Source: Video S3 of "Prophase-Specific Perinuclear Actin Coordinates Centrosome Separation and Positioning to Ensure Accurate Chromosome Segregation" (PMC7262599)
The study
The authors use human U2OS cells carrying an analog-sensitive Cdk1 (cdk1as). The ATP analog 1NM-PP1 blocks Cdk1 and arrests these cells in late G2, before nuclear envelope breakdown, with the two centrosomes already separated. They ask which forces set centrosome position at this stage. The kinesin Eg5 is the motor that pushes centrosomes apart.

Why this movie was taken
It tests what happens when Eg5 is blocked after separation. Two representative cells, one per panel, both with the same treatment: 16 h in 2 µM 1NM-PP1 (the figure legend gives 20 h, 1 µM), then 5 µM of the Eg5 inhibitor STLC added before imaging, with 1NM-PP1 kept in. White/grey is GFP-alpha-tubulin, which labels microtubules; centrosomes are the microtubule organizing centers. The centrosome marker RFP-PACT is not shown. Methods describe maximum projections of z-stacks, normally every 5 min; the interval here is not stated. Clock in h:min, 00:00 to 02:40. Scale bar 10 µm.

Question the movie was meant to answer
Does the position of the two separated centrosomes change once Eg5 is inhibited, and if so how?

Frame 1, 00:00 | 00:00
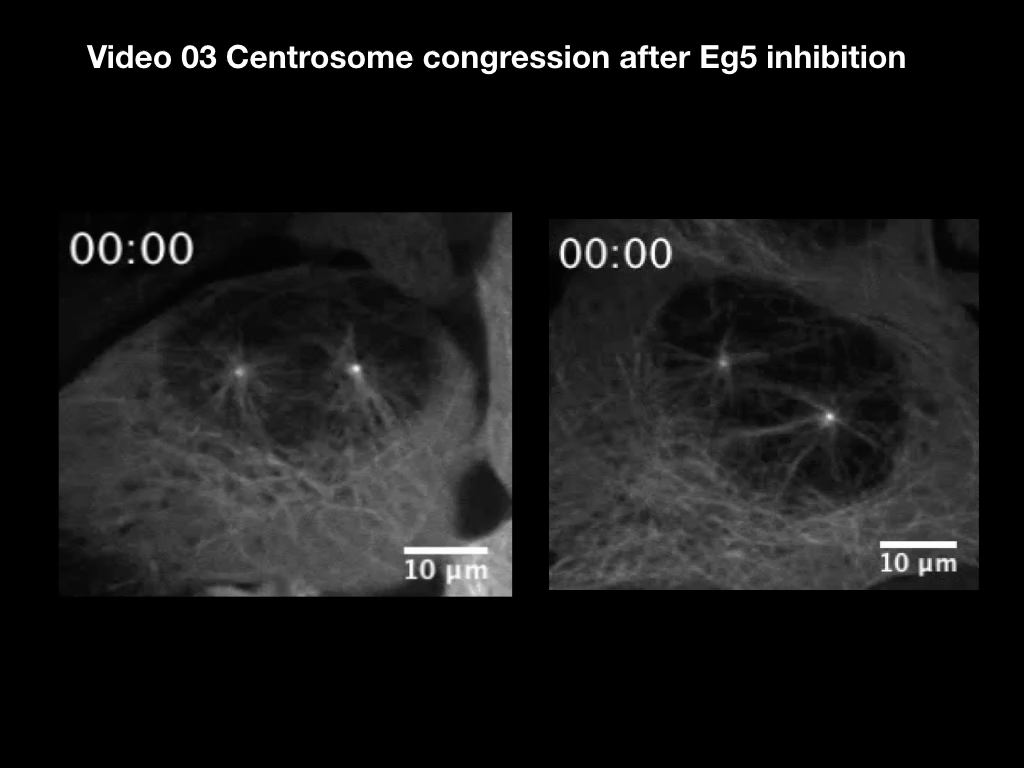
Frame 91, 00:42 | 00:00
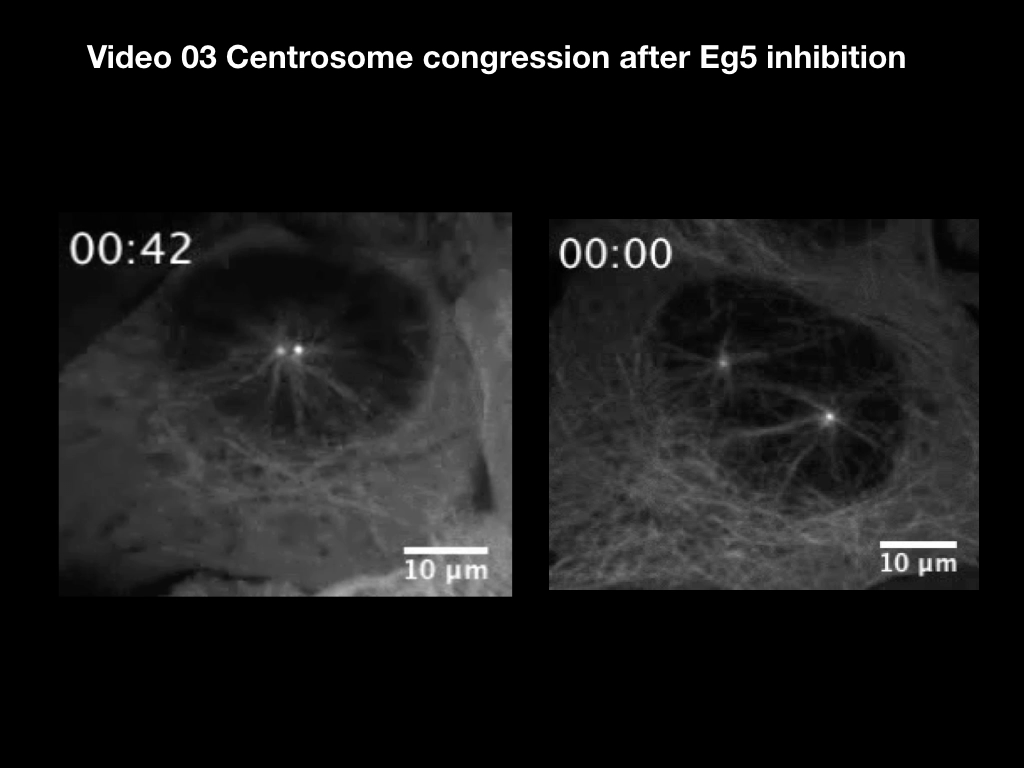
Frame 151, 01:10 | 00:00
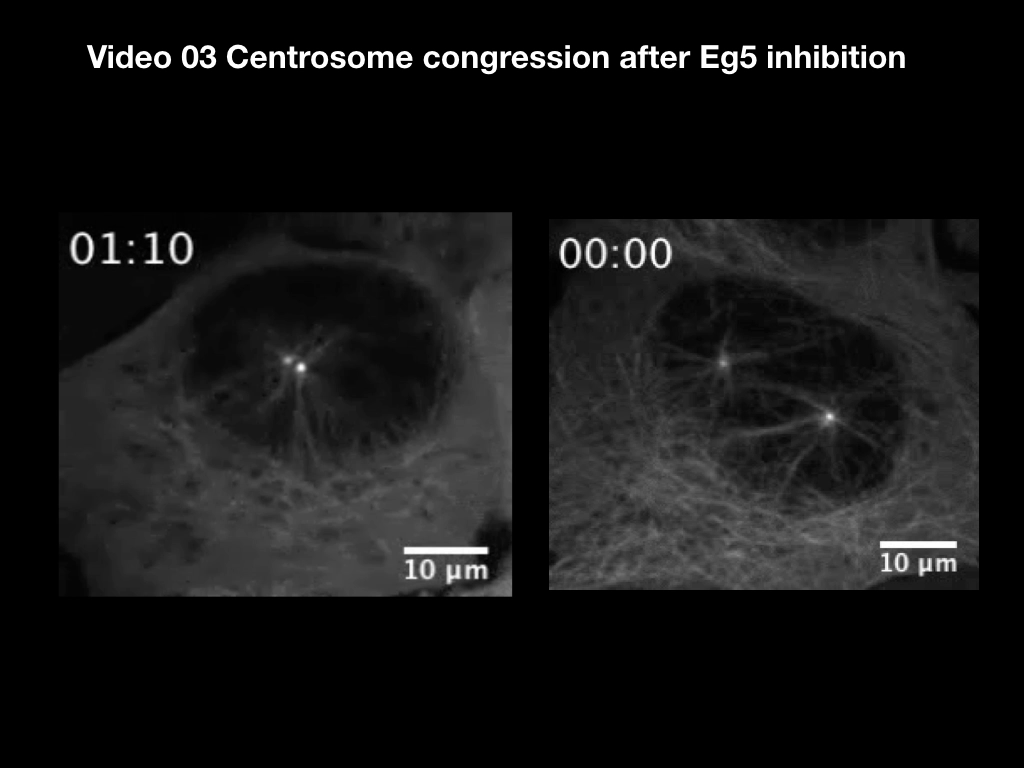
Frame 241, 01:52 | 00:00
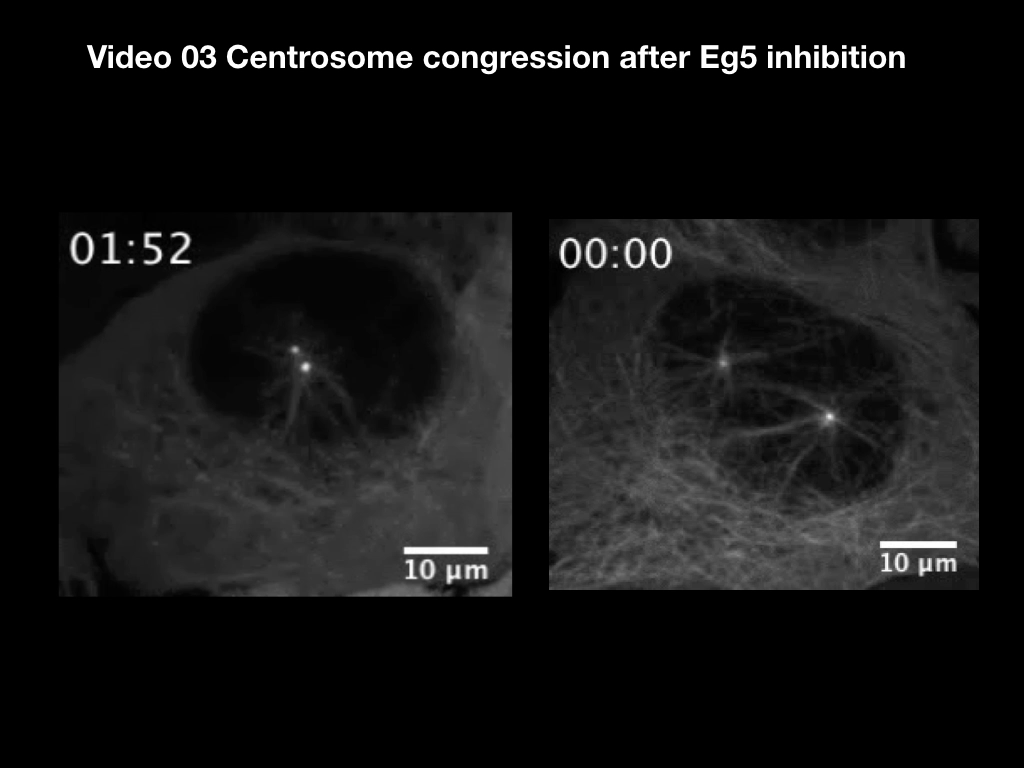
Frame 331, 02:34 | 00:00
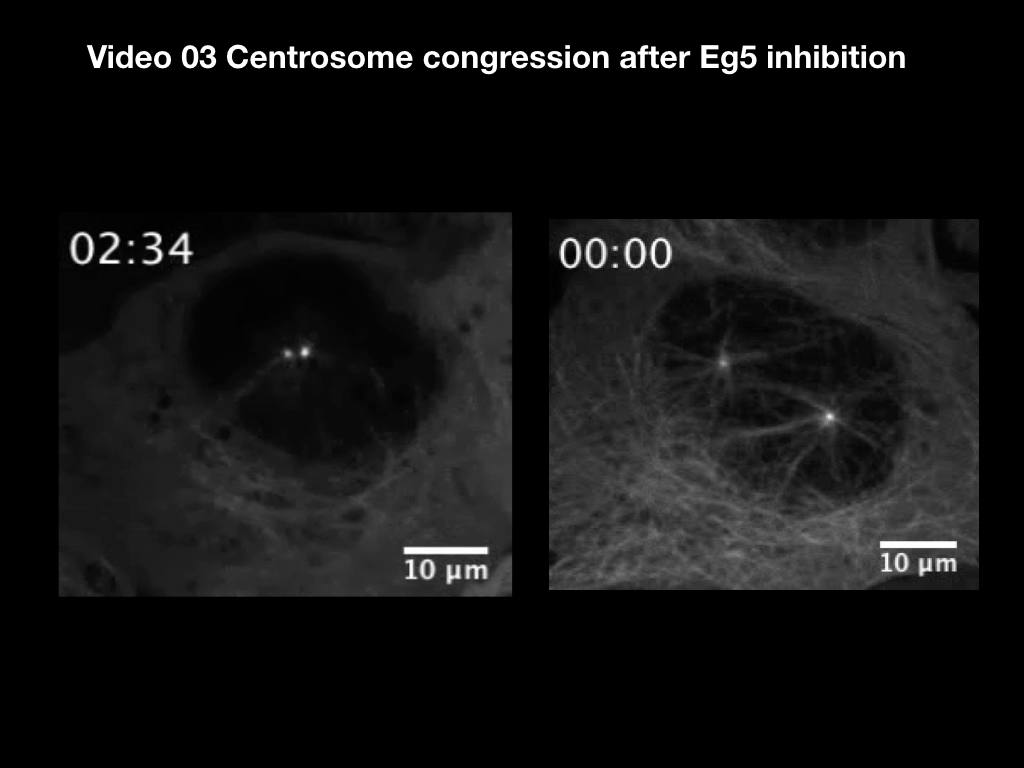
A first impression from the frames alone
The two centrosomes take turns: the brighter, ray-rich one travels first and the dimmer one closes the gap later. Seen, by rough reading of the contact sheets in the lab frame: in the first cell the brighter centrosome covers most of the distance between 00:08 and 00:28, then stays nearly still while the dimmer one closes most of the rest by 00:42. In the second cell the brighter one does more of the first approach (00:04-00:32), and the dimmer one does most of the rapid step after 00:58. A simple shared contraction between asters should move both together. Inference: each centrosome may be driven or released independently, for example by force that scales with its own microtubules or by separate nuclear tethers. Caution: the nucleus also drifts and changes outline, and this could account for much of the asymmetry, especially in the first cell.

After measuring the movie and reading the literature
Paired centrosomes close unevenly; brightness does not decide
When the motor holding two centrosomes apart is blocked, they can close the gap unequally and sometimes one after the other, but the rule that the brighter one goes first holds in only one of two cells once movement of the nucleus is subtracted, and the paper already reports the unequal movement.

What could not be tested comes first: 3D motion, centrosome age, a true nuclear marker and many cells are all missing, so no cause is tested here. The brighter-first rule came out at 1 of 2 cells.

In late G2 two centrosomes sit apart under a flat nucleus, held there by Eg5, and come together when Eg5 is blocked. The first reader saw the brighter, ray-rich one travel first and the dimmer later. I measured each against the nucleus it slides on: one image per two-minute step, both centrosomes tracked, nuclear outline fitted.

In the first cell the claim about movement holds. From 8 to 28 minutes the brighter contributes 6.9 um and the dimmer 2.3; from 28 to 42 minutes it is 0.3 against 2.2. Nuclear correction hardly matters. In the second cell it fails. The lab-frame order is there (4.1 against 2.5 um early, 2.3 against 3.2 late), but the nucleus drifts about 4.5 um, and relative to it the dimmer does slightly more at first (3.9 against 2.7) and both share the late step.

Aster size does not explain it. The first cell's leader has no extra rays (ratio 1.04); the second cell's brighter centrosome has more (1.37) and does not lead.

Two results go against a purely irregular reading. In Video S5 one centrosome makes all the net closure up to about 54 minutes (4.9 against -0.2 um), and the paper's Fig 4B shows the other arriving afterwards. With cell 1, that makes 2 of 3 cells staggered. On the other side, random swapping of the steps gives turn-taking this strong in 30-51% of trials, a weak test.

The paper already reports the solid part: congression is asymmetric, with more- and less-displacing centrosomes in 80 cells, no mother/daughter difference, and stochastic force differences suggested. It does not discuss order or brightness in the passages I read; Figs 2, 3, 5, 6 and 7 were not opened.

Best explanation: unequal movement that varies between cells, perhaps with a centrosome stopping once it reaches the nuclear centre. In cell 1 the brighter slows within about 1.2-1.5 um of the centroid while its partner is still about 4 um out. Stop-and-wait is inference; cell 2 does not show it, and cell 1's pair began equally far out, so it cannot say who goes first. Interest is low: the asymmetry is published and the brightness rule does not hold.

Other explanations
1. Brighter or larger aster drives earlier movement (about 5%). For: cell 1 (1 of 2). Against: cell 2 after correction; no ray excess at cell 1's first mover.
2. Stop and wait: a centrosome halts on reaching the nuclear centre and its partner follows (about 40% as a contributor; compatible with the best explanation). For: in cell 1 the brighter is ~1.2-1.5 um from the centroid by ~32-40 min and adds little while the dimmer is ~4 um out; in Fig 4B C1 reaches the centre and stays while C2 drops later. Against: cell 2 does not show it; cell 1's pair began equally far out (6.8 and 6.9 um), so it does not say who goes first; after 42 min in cell 1 both keep wandering.
3. Nuclear drift alone: cell 2 about 80%; cell 1 under 5%.
4. Hidden motion in z: not excluded by a projection.
5. Older centrosome first: age unknown here; Fig S1C shows no mean difference in MSD.

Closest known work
PMC7262599 (source, opened): same cells and treatment; reports unequal mobility without age bias; what is left is order within a pair, visible in Fig 4B but not analysed, and a negative on brightness from two cells. PMC10791920 (opened at keyword passages): prophase centrosomes tracked in 3D with the nucleus in RPE-1, cites coordinated motion along the envelope; no Eg5-block turn-taking in the passages read. PMC9393730 (search abstract only, not opened): Eg5 inhibition collapses prophase spindles in RPE-1. Piel et al. 2000, as cited by the source: unequal mobility in early S phase; not found, not opened. Waters, Cole and Rieder 1993 (force intrinsic to each aster): from memory, not found, only a lead.

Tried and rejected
My first draft said that in Video S5 the second centrosome never takes a turn; that was wrong, because my track ends at ~54 min with 7.1 um left and Fig 4B shows its later move. The S5 brightness readings (110 vs 102, 104 vs 107, 110 vs 109) lie under marker rings and are dropped. Radial border tracing failed and was replaced by sequential ellipse fits. Checks returned no output. Step-by-step correlations of the two contributions (lab -0.69 and -0.55; nuclear -0.67 and -0.52; three-step -0.35 to -0.42) favour alternation but are not used as evidence: drift or centroid error moves the two shares in opposite senses. Rotation correction changed little.

